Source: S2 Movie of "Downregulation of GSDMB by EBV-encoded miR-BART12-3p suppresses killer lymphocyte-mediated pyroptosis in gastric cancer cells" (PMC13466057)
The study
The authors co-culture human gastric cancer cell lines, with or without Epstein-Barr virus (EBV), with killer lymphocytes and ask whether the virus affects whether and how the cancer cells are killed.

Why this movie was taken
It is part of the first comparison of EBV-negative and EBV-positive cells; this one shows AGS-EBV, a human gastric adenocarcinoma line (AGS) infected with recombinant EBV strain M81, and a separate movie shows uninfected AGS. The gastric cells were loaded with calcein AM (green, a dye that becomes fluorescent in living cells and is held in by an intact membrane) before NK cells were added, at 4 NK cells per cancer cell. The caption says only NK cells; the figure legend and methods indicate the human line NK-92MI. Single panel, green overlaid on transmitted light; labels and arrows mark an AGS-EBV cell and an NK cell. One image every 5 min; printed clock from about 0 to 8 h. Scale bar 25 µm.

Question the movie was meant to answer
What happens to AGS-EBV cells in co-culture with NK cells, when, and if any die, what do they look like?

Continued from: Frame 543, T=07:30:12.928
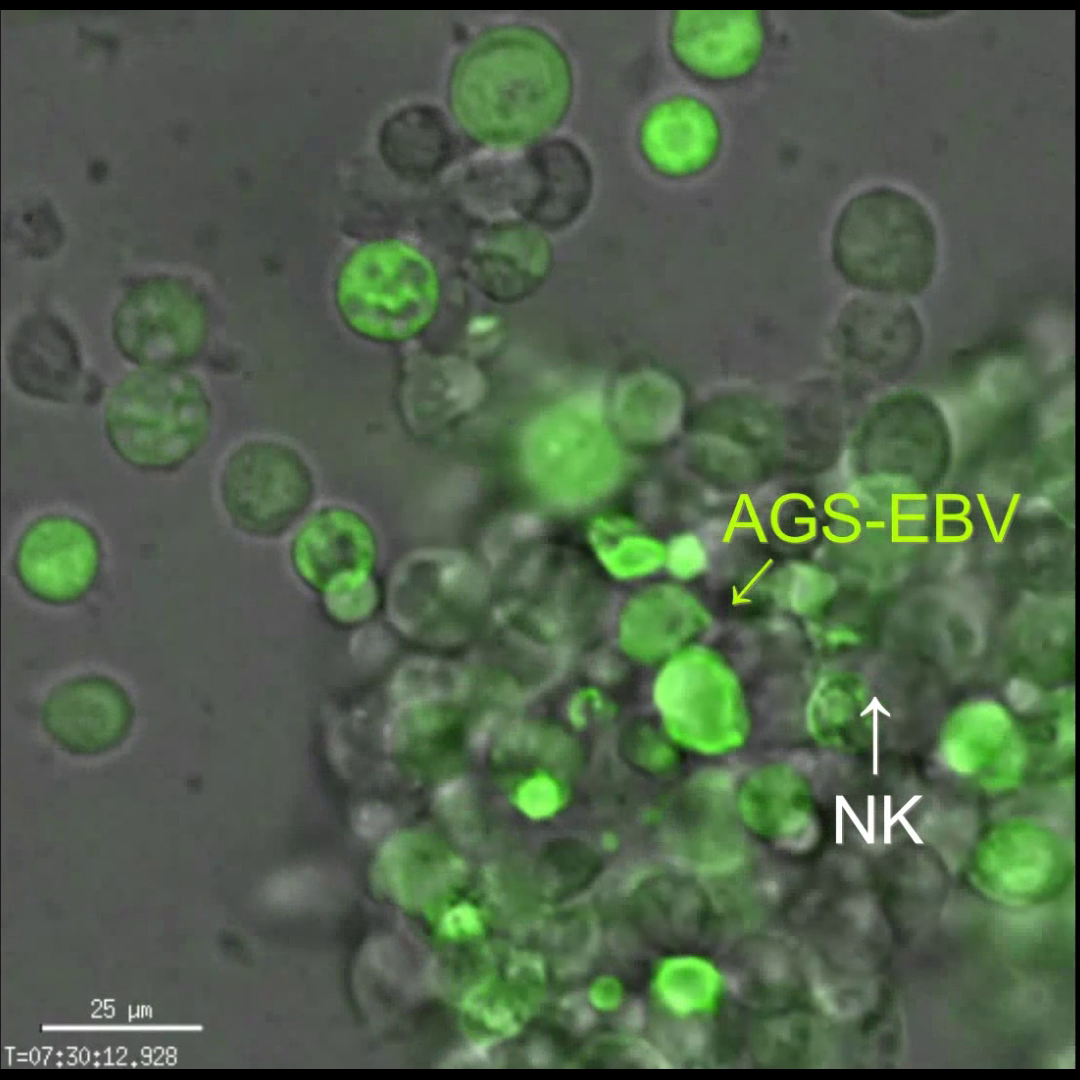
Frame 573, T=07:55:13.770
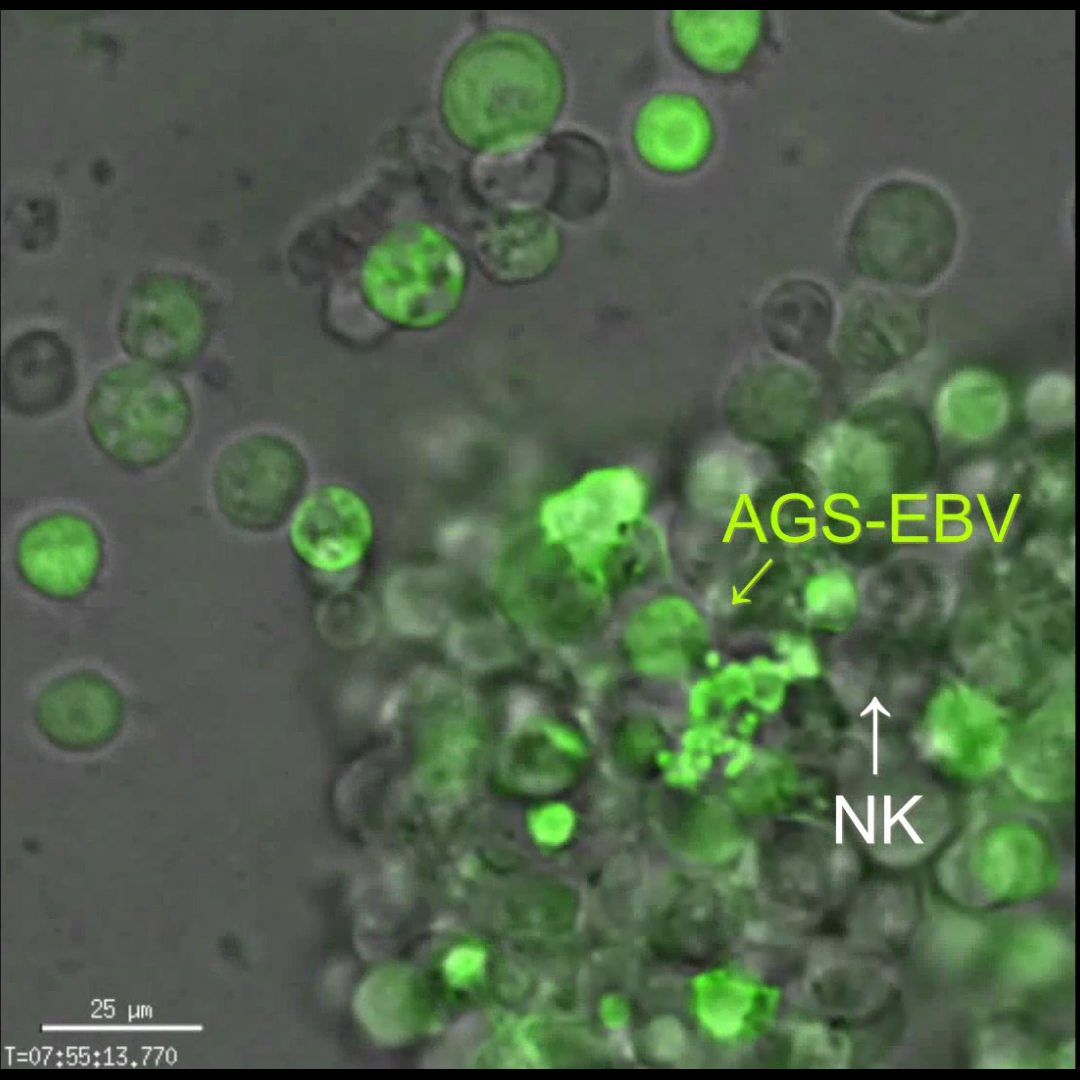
The marked AGS-EBV cell finally dies, in an apoptosis-like way, after about 7.5 hours among unlabelled cells. It is still a smooth oval at 7:35, with a small calcein bead tethered at one end. By 7:40 it has shrunk into a lobed body, by 7:45 it is blebbing, and by 7:55 it is a network of beads. Shape collapses within about 10 minutes while the pieces keep their dye, so caspase-driven contraction and resealing fit better than perforin lysis alone. My earlier "resists lysis" described a delay, not protection. Repeated sublethal hits may have added up, as reported for cytotoxic T cells [PMC8410835], but no synapse is resolved. Its dim companion stays a whole sphere, confirming that it is a separate cell.

The rimmed target may follow. It blurs from 7:30 and is lost from view by 7:50, while the bright material beside it roughly doubles in dye-filled area between 7:30 and 7:45, becoming an angular mass, then a wedge at 7:50 and lumpy by 7:55. The target may be collapsing into that mass, though it also slips out of focus, and the fourth victim's fragments were already there. The debris ring by the NK arrow breaks up by 7:35, favouring loose attachment over engulfment. Isolated bright targets outside the cluster remain intact.

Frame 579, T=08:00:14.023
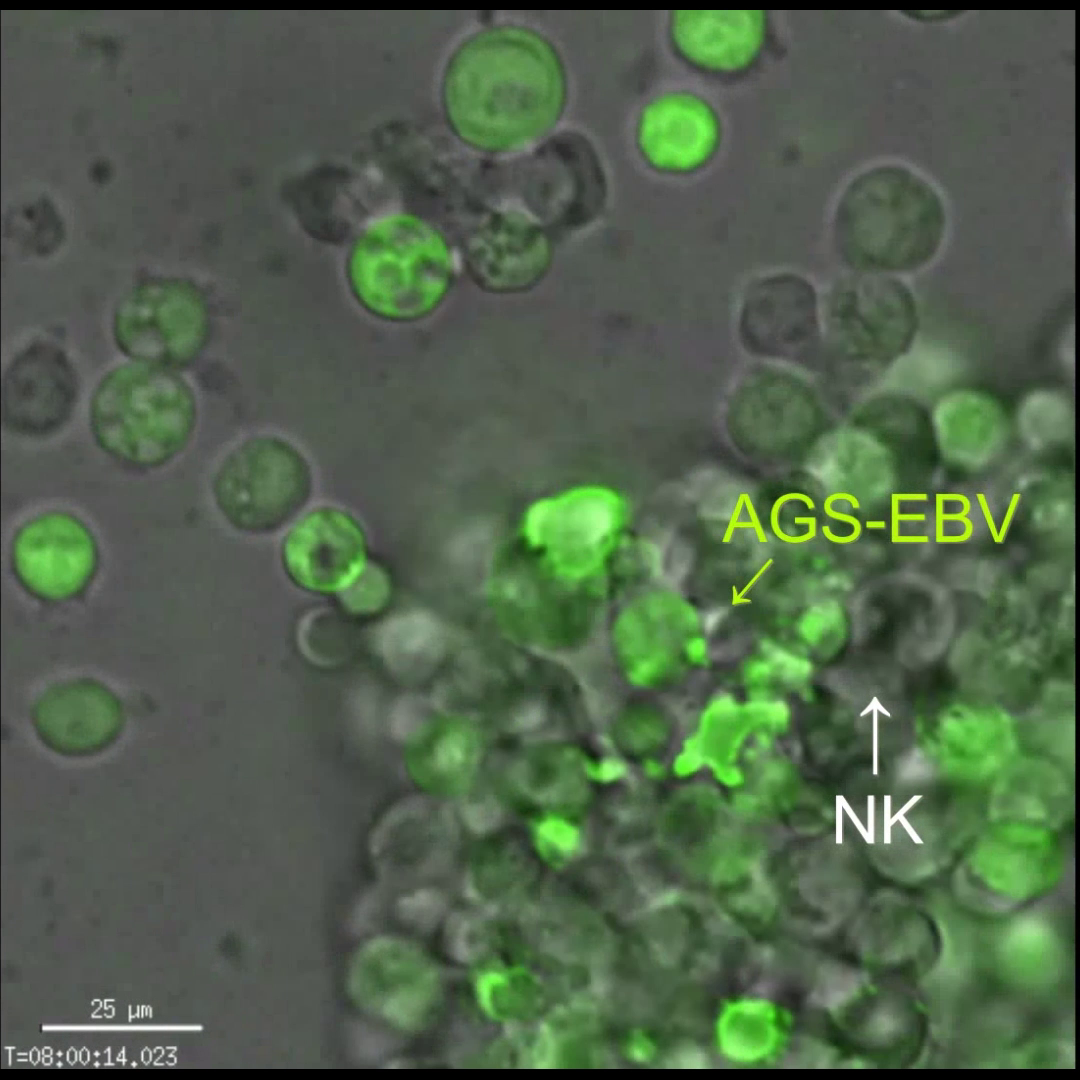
The marked AGS-EBV cell's remains are being remodelled while their membranes stay largely sealed. Between 7:55 and 8:00 its open bead network becomes a more compact, horned mass about 17 µm long that still holds calcein, with paler pieces beside it and a small fragment about 13 µm away. Crawling neighbours could bunch sealed bodies this way, though residual contraction or a focal shift might contribute. The adjoining companion stays whole; the bead now at its edge is probably debris stuck to it.

The rimmed target's fate stays open. A large, dimmer round body lies beneath the bright mass, which has smoothed into a cap, but a dim, vacuolated neighbour of similar size already lay there while the rimmed target was still bright. The rimmed target has therefore either contributed to the cap by dying or left the focal plane. Lower in the cluster, a bright clump curls around a dark gap, as wrapped debris did earlier.

Overall, the clearest deaths of these infected targets are staggered, blebbing into dye-filled fragments. That supports apoptosis-like killing, but only comparison with uninfected AGS can show what EBV contributes. Isolated bright targets outside the cluster remain intact.

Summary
NK cells meet calcein-loaded AGS-EBV cells, whose trapped dye reports intact membranes. From scattered contacts at 0 h, the cells gather into clusters that are dense by 8 h. Death inside them is staggered. One target fragments by 0:20, a second between 1:35 and 1:55, a third between 2:00 and 2:20 (after an unlabelled cell pressed on it), a blebbing one enters from the field's edge at 3:35, and another, partly hidden, probably breaks up around 6:30–6:45. The marked cell is repeatedly deformed yet keeps its dye until 7:35, then shrinks, blebs and becomes a bead network by 7:55.

In the clear cases, shape collapses within about 10–20 minutes while the pieces stay calcein-bright. Caspase-driven actomyosin contraction, triggered by granzymes or death receptors, would explain this better than immediate lysis, though neither caspases nor synapses are visible. The sealed fragments then bunch, string out and split for hours, probably pulled about by neighbours. A minority looks different: a thin-walled bubble at 0:40–0:45 fades to haze, and a smooth dye-filled bubble swells from about 13 to 17 µm between 3:20 and 3:35.

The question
Some AGS-EBV cells die in co-culture, from the first 20 minutes to nearly 8 h, while many keep their dye: the calcein-bright area is about 3% of the field at both ends. The commonest clear form is apoptosis-like; 1:30–1:55, 1:55–2:20 and 7:35–8:00 show it best. Ballooning at 0:40–0:50 and 3:15–3:50, and the hollow-looking cell that faded by 1:10, suggest that lytic death also occurs, and lysed cells are harder to see. The companion movie of uninfected AGS is strikingly different: smooth dye-filled balloons swell on many cells from about 15 min, and the bright area falls from about 12% of the field to none by about 1 h. Infection therefore goes with slower, more fragment-forming death in these two fields. They do not prove that NK cells caused each death, identify the pathway, give a death rate or show that EBV is the cause; those need targets without NK cells, death markers and replicates.

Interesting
1. *The form of death appears to shift from ballooning lysis to sealed fragments with EBV.* Ballooning fits pyroptosis; granzyme A can cleave gasdermin B, and only isoforms containing exon 6 then kill [PMC10154425]. Confidence is moderate for the contrast, low for the mechanism. Test: gasdermin B cleavage, caspase-3 and membrane-impermeant dye in both lines, with gasdermin isoforms removed or restored.

2. *Deaths occur inside clusters, while isolated bright targets survive.* The marked cell's long delay would suit accumulating damage. Confidence is moderate for the pattern and low for the cause, since crowding concentrates both cells and stress, and dim isolated cells may already have leaked: lysed AGS keep a similar faint signal. Test: count contacts per target, using perforin-deficient NK cells.

3. *Calcein-filled fragments seem to wrap around other cells.* A fragment reaches a dark cell beside the NK arrow at 6:55, stretches onto it and outlines it by 7:10. Sealed debris could carry viral or tumour antigens to lymphocytes, or occupy them. Confidence is moderate for attachment and low for uptake. Test: label NK cells separately, image in 3D, and stain for phosphatidylserine and viral proteins.

